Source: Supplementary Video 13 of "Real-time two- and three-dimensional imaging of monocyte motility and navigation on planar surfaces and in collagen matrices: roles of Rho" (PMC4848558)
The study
The authors film primary human blood monocytes on flat surfaces and in loose or dense collagen type I gels, with and without inhibitors of Rho, ROCK or nonmuscle myosin II, to examine cell shape, motility and chemotaxis.

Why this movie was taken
It is the recording without inhibitor in the dense gel (2.4 mg/ml collagen). Living monocytes are labelled with Alexa Fluor 488-conjugated anti-CD14 antibody (green), which marks the monocytes; the collagen is not labelled. Single panel: each frame is an extended-focus projection of a spinning disk confocal stack (42 planes, 1 µm apart, 60x objective), one stack every 2 min for 30 min, at 37 °C. Each time point is repeated over several file frames. No clock is printed. Scale bar 10 µm. Whether a chemoattractant gradient was present in this recording, and its direction, is not stated.

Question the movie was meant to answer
What shape does a monocyte take in a dense collagen matrix, what kind of protrusions, if any, does it form, and how do its shape and position change over time?

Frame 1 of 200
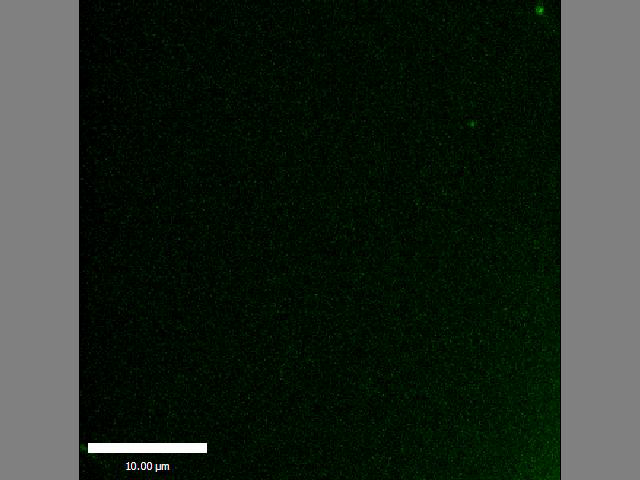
The system is a primary human monocyte, a blood phagocyte that must squeeze through connective tissue after leaving a vessel, here challenged by an unlabelled 2.4 mg/ml collagen I gel. Anti-CD14 antibody marks CD14, a GPI-anchored co-receptor for LPS on the monocyte's outer membrane, so the label should outline the cell surface and whatever it pushes out. In other leukocytes, Rac- and Cdc42-driven actin assembly extends the front, while Rho, through ROCK and myosin II, contracts the cortex, pulls in the rear, and can raise the pressure that inflates blebs. In dense gels the pores are probably small relative to the cell body and its stiff nucleus, so a monocyte must deform to pass. With no inhibitor present, this recording tests which shape and protrusions the intact machinery produces.

No monocyte body or protrusion can be recognised in the imaged volume yet. The matrix holds only a few submicron to micron-sized CD14-antibody spots, which could be shed membrane fragments, debris or antibody aggregates. A faint, diffuse glow along one border may come from a labelled cell just outside the field or focal range, but it has no cell outline, so neither shape nor movement can be judged.

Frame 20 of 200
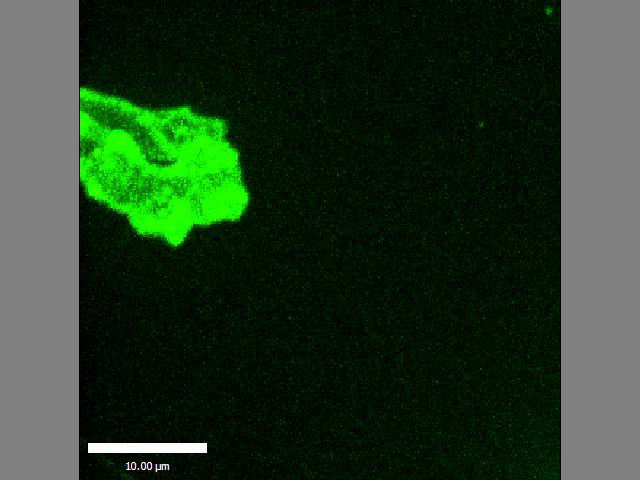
A monocyte is now migrating through the dense gel, and its leading part enters the imaged volume as a broad, lobed front. Rounded lobes 2–3 µm wide appear first. The front then advances roughly 9 µm, about 4–5 µm/min if these are consecutive stacks, and becomes angular, with short blunt projections and curved CD14-rich ridges across the body. The two matrix spots shift less than 1 µm the same way, from drift or the cell pushing the gel, so drift cannot explain the advance.

The ridges fit folded membrane sheets, probably extended by Arp2/3-driven actin assembly, since overlapping membrane looks brighter in a projection. The early rounded lobes could instead be blebs inflated by myosin pressure; the label shows membrane, not actin, so it cannot decide. The rear is still outside the field, so neither whole-cell shape nor tail retraction can be judged yet.

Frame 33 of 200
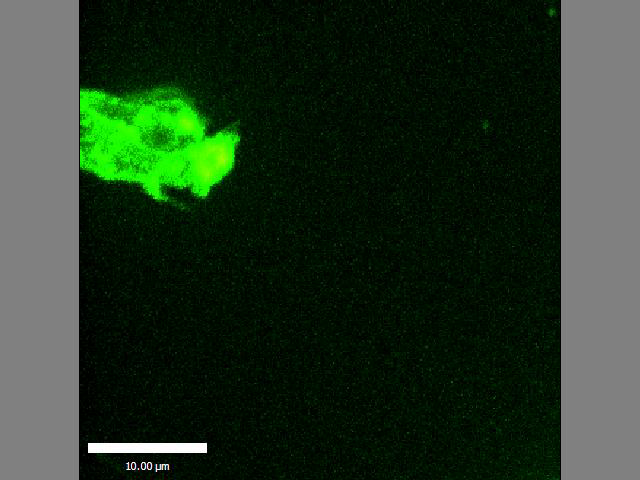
The monocyte has paused its advance and is reshaping its front. In about one stack interval the leading tip ends up almost 1 µm behind its last position, while the two matrix spots shift about 0.4 µm the other way, so drift does not explain the stall. The broad lower part of the front, with its blunt projection, is withdrawn by about 3 µm. What remains is a CD14-dense lobe about 5 µm wide, set off from the body by a notch, as if the cell were abandoning one path and keeping another.

Thin, faint veils now fringe the upper side, the tip and the lower edge. They look more like membrane sheets than rounded blebs, which favours actin-driven lamellae. Rho–ROCK–myosin contraction could have withdrawn the lost part, but actin disassembly would also fit. The dim, ringed area in the body may be a membrane cup or a gap between folds. The rear remains out of view.

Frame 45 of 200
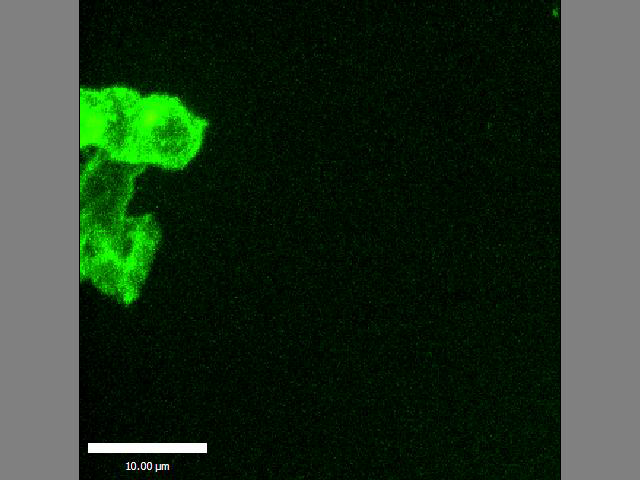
The monocyte has withdrawn its leading lobe, while a large new branch has appeared at its side. Over about one stack interval the tip falls back nearly 3 µm. The matrix spots shift only about 0.3 µm the other way, so this is true retraction. The CD14-dense lobe I thought the cell was keeping is gone, along with the veils, leaving a smoother, rounded end with one small point.

The branch reaches about 12 µm from the body's lower flank, through a dim neck with CD14-lined edges into a broad, angular, folded end. If it grew within this interval, that is about 6 µm/min. Its angular, sheet-like form favours actin-driven lamellae over rounded blebs, and simultaneous loss of the old front suggests competition between protrusions for the next path, probably with contraction helping withdrawal. The neck appears to join the body, but part of the branch lies outside the field, so sideways entry or an overlapping second monocyte remains possible.

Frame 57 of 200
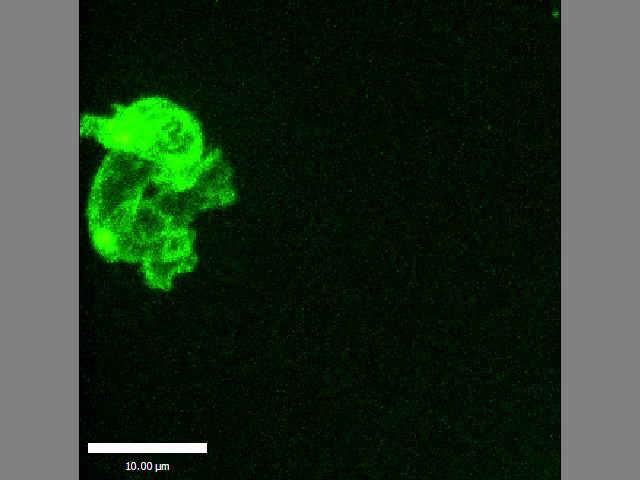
The monocyte is moving fully into view, with its rear narrowing while the side branch broadens into a front. Where the body crossed the field border it was about 5 µm wide. It is now a rounded body roughly 9 µm across trailing a stalk about 2 µm wide, which suggests a tail being drawn in, probably by Rho–ROCK–myosin II contraction. The body's former tip has barely moved.

The branch's far edge is now visible and curves into the body, so one branched cell is more likely than two, though overlap is still possible. Its lower tip swings about 3 µm forward while shortening about 1 µm, and a new angular fan opens beside the body, reaching about 2.5 µm past the old tip within roughly one stack interval. The remaining matrix spot hardly shifts. These thin, ridged sheets fit actin-driven lamellae better than blebs. The micron-sized dark rings could be membrane cups, or gaps around collagen fibres.

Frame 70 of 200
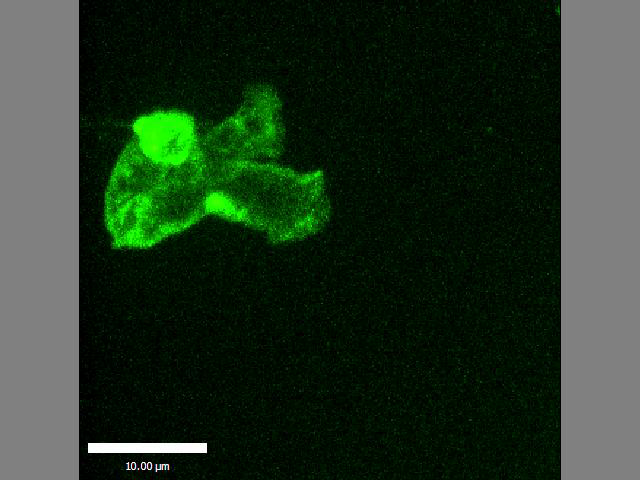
The monocyte has drawn in its tail stalk and shifted its substance into two new fronts, so nearly the whole cell, about 19 µm across, now seems to lie in view. In place of the stalk, only a faint thread runs from the rounded part back along the stalk's course, probably a retraction fibre still holding the matrix. The rounded, CD14-dense part has shrunk from about 9 to 5 µm, so the part I called the body now looks more like a contracting rear. Its strong CD14 signal fits membrane crumpled as the rear shrinks, probably under Rho–ROCK–myosin II contraction.

Ahead, the fan has become a broad lobe reaching about 8 µm farther, roughly 4 µm/min over one stack interval, beside a second, upward lobe. The old lower tip has withdrawn about 3.5 µm, again one protrusion lost as others grow. The lobes' wide shape and angular edges favour actin-driven lamellae over blebs, though a projection does not show how thick they are. They join the dense rear through a continuous labelled surface, supporting one branched cell. The concave edge between lobe and rear, with its CD14-rich patch, could be taut cortex or a fold against an unseen collagen fibre.

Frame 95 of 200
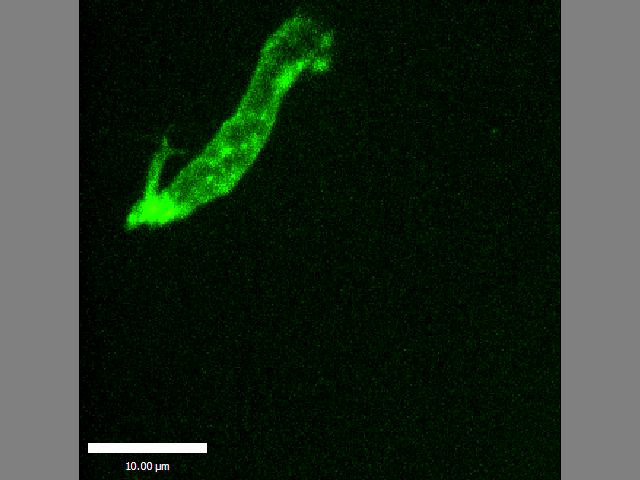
The monocyte has drawn its branches into one axis, with the upward front now leading and the cell reduced to a tube about 23 µm long and 3–4 µm wide, probably threading a gap in the gel. The upward front advanced about 6.5 µm in roughly the first of two stack intervals, then stalled and broadened. The competing lobe was still extended then, rounded enough that a bleb-like swelling cannot be excluded, but is now gone, and the cell's projected area falls from about 173 to 97 µm². The authors' 3D reconstruction (Supplementary Video 14), whose cell matches the first of these stacks, shows a single forked cell. Its branches look like thick arms with blunt, flared ends, although blur along depth exaggerates thickness, and its broad rear is an arm hooking back through depth.

That hooked rear arm has since been drawn in to its bend, where the cell narrows to a point dense in CD14, probably crumpled membrane under Rho–ROCK–myosin II contraction. From it a stalk about 1 µm wide runs to fine forked threads where the rounded rear stood, probably retraction fibres still snagged on collagen. A CD14-rich patch persists at the concave edge but has moved about 12 µm with the cell, arguing against a fold held by a fixed fibre, if it is the same patch.

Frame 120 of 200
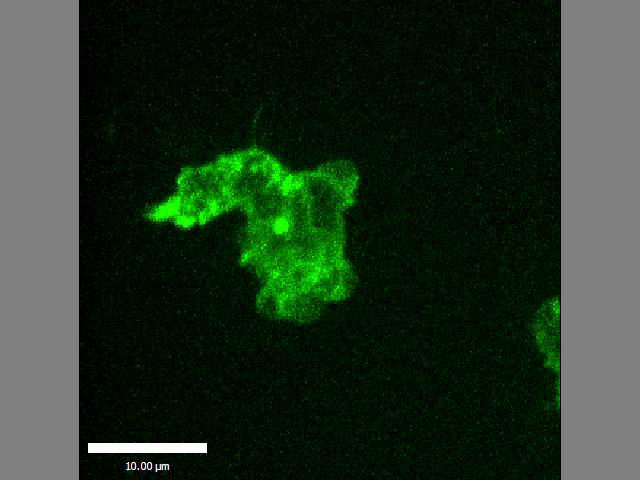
The monocyte has reversed its choice of path, abandoning the upward front and building a broad one downward. The old front first narrowed ahead of a neck, behind which the body swelled to about 8 µm around a dim core, possibly the nucleus held up at a tight pore. A flank protrusion appeared while that front was still extended. It then advanced about 9 µm, roughly 4–5 µm/min if in one stack interval, as the old front withdrew more than 10 µm, again suggesting that the two compete, for example for actin, membrane or polarity signals.

The new front's scalloped, folded outline fits actin-driven lamellae, though small blebs remain possible. In neutrophil-like cells in collagen, Arp2/3-dependent sheet pseudopods are not needed to move but make turning more frequent (PMC5614560), so such a front would suit a change of direction. The forked rear stalk is gone, but the CD14-dense tail advanced only about 2 µm. A new thread from the upper surface is probably a retraction fibre. The CD14-rich patch has apparently condensed into a round spot carried about 12 µm with the withdrawing membrane, perhaps clustered or internalised CD14–antibody. A second labelled cell, probably another monocyte, is entering across the field.

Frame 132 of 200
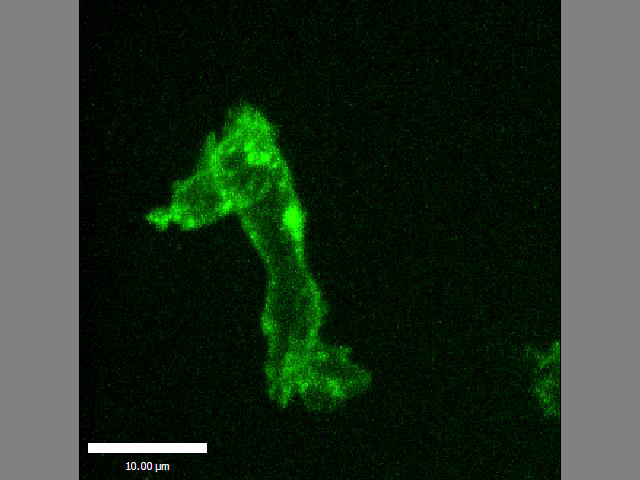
The monocyte is extending the downward path while its tail stays put, stretching itself into a bent tube about 28 µm long along its midline. The new front advances about 7 µm, or 3–4 µm/min over roughly one stack interval. Behind it, the body slims from about 8 to 3–5 µm and the stub of the old front disappears, so membrane and cytoplasm have probably been fed into this limb. CD14 lines the tube around a dim interior, as expected for surface label around cytoplasm. The front ends in a ragged, folded fan that favours actin-driven lamellae over blebs.

The cell is still not fully polarised. A second protrusion rises about 4 µm where the upper thread stood, so that thread may have been a filopodium or anchored fibre guiding extension rather than simply a retraction fibre. The tail tip has not moved but has lost CD14 brightness, perhaps as folded membrane unfolds. The CD14-dense spot shifts only about 1 µm, so during this step it stays behind while the front extends. The slight neck beside it, about 3 µm wide, could mark a pore.

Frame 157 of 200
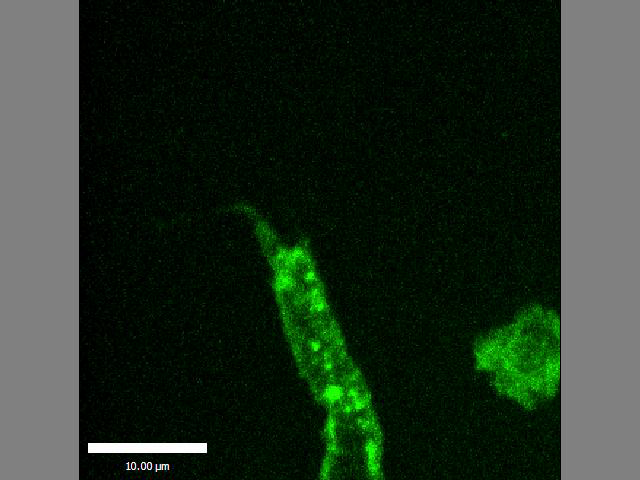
The monocyte has finally released its rear and moved almost wholly into the downward path, in two phases. First the upper protrusion withdrew about 6 µm and the front forked around an unlabelled gap 4–5 µm wide, while the tail tip crept only 1–2 µm. Then one limb vanished, the cell straightened into a tube 4–5 µm wide along the other, and the side-arm tail collapsed by about 11 µm, or 5–6 µm/min if in one stack interval.

Slow holding, then rapid release fits an anchored tail freed by Rho–ROCK–myosin II contraction. A tapering thread still traces the old bend, probably a retraction fibre.

The CD14-dense spot, if the same one, now travels with the cell, about 9 µm in the first phase and 6 µm in the second. Its first move comes while the tail is still held, so material in the cell's middle probably goes forward before the rear lets go. Other spots join it, perhaps internalised or clustered CD14–antibody. The front has left the field. The second cell advances more slowly, about 2.5 µm per step or 1–1.5 µm/min, with a broad, ruffled margin around a dim core, possibly its nucleus.

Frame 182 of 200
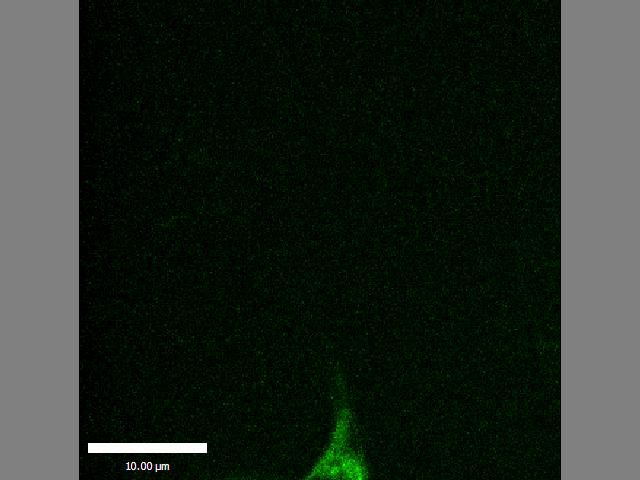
The monocyte is hauling its rear out of the imaged volume along the downward path. The rear end of its body advances about 8–9 µm in each of two successive steps, roughly 4 µm/min if each is one stack interval, so retraction is similar in both. In the first step the part still in view shortens and rounds behind a bend. The CD14-dense spot can no longer be identified with confidence, but both bright candidates lie within about 2 µm of its last position, one ahead and one behind. If either is the same spot, the rear is closing on the cell's middle, which fits contraction, probably Rho–ROCK–myosin II. Fine threads trail behind, then a single tapering tail about 7 µm long joins a cone-shaped rear, probably held by remaining collagen attachments.

A dim lobe and thin CD14-labelled sheet appear beside the body, then largely vanish. They could be a brief lamella from this cell or part of another, since the companion reconstruction (Supplementary Video 14) shows a neighbouring monocyte just outside this field earlier in the recording.

The second cell first withdraws about 2 µm and shows less of itself, then leaves view within one step, either sideways or out of the focal range.

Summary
The monocyte moves through collagen by extending competing protrusions, keeping one and withdrawing the rest, then pulling its rear along. Actin probably drives the extension and Rho–ROCK–myosin II the retraction; neither was labelled. The file holds 17 distinct stacks; times here assume 2 min between them, and would be about 6% shorter if the whole set spans exactly 30 min.

The field starts without a recognisable cell. By 2 min a lobed front has entered, and by 4 min it is broad. At 6–8 min it stalls and withdraws while a side branch appears. By 12 min the cell has a dense, compact rear and two spread lobes. By 16 min it is a tube about 23 µm long heading upward, but by 20 min it has abandoned that path for a downward one. At 22 min it is a bent tube about 28 µm long with its tail still held. By 26 min the tail has released, and by 30 min the body is leaving the field behind a tapering tail. Fronts advance at about 3–6 µm/min, but the rear's net displacement from 12 to 30 min is only about 28 µm, roughly 1.6 µm/min, because of detours and holding. The gel spots drift about 3 µm over the whole recording, too little to explain these movements. Movement through depth is not visible in the projection.

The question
In this dense gel the monocyte has no fixed shape. It alternates between branched, many-lobed forms (frames 45 and 70) and an elongated, sometimes bent tube (frames 95 and 132), and ends with a narrow tail (frame 182). Its protrusions are broad, with angular, ragged edges that favour lamellae over blebs; fine threads trail its rear. The authors' 3D reconstruction of the 14 min stack (Supplementary Video 14) shows one forked cell with thick, blunt arms and a rear hooked through depth, so areas that look like flat sheets in projection may not all be thin. Some rounded lobes (frame 20's interval, 95's interval and frame 120) could be blebs. The cell crosses the field with repeated turns. The answer is clear for changing shape and position, but partial for protrusion type, because 2 min intervals can miss fast blebs and actin is unlabelled. One main cell cannot show what is typical, or whether it follows a gradient.

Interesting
First, growth of one protrusion repeatedly accompanies loss of another (frames 45, 70 and 120). This could mean competition for actin, membrane or polarity signals, letting the cell sample pores. In dendritic cells, loss of microtubules from side protrusions triggers their RhoA–myosin retraction (PMC7265309), which is another possibility here. The pattern is fairly certain, the cause is not. Fast imaging of F-actin, microtubules and active Rac with labelled collagen, plus local Rac photoactivation, would test it.

Second, a CD14-rich patch at the concave edge apparently becomes a round spot that travels with the cell (frames 70 to 157), after which it cannot be told from other spots. It could be clustered or internalised CD14–antibody; CD14 is taken up slowly even in unstimulated cells (PMC7904555). The Y-27632-treated monocyte in loose gel (Supplementary Video 9) also carries a bright round spot for much of its recording, so such spots are not special to this gel. Confidence is low to moderate, since identity across stacks is inferred. Fab fragments, an acid wash and endosome markers would separate the options.

Third, the tail crept only about 3 µm from 16 to 24 min, then collapsed about 11 µm by 26 min. Adhesion, or a nucleus stuck at a pore, could delay it; the swollen body around a dim core near 18 min is compatible with the latter. Dendritic cells need about 5–10 min to pass 4–2 µm constrictions, and longer with myosin II or ROCK inhibited (PMC6474329). I am confident of the delay only. Nuclear dye, labelled collagen and integrin blockade would distinguish these.

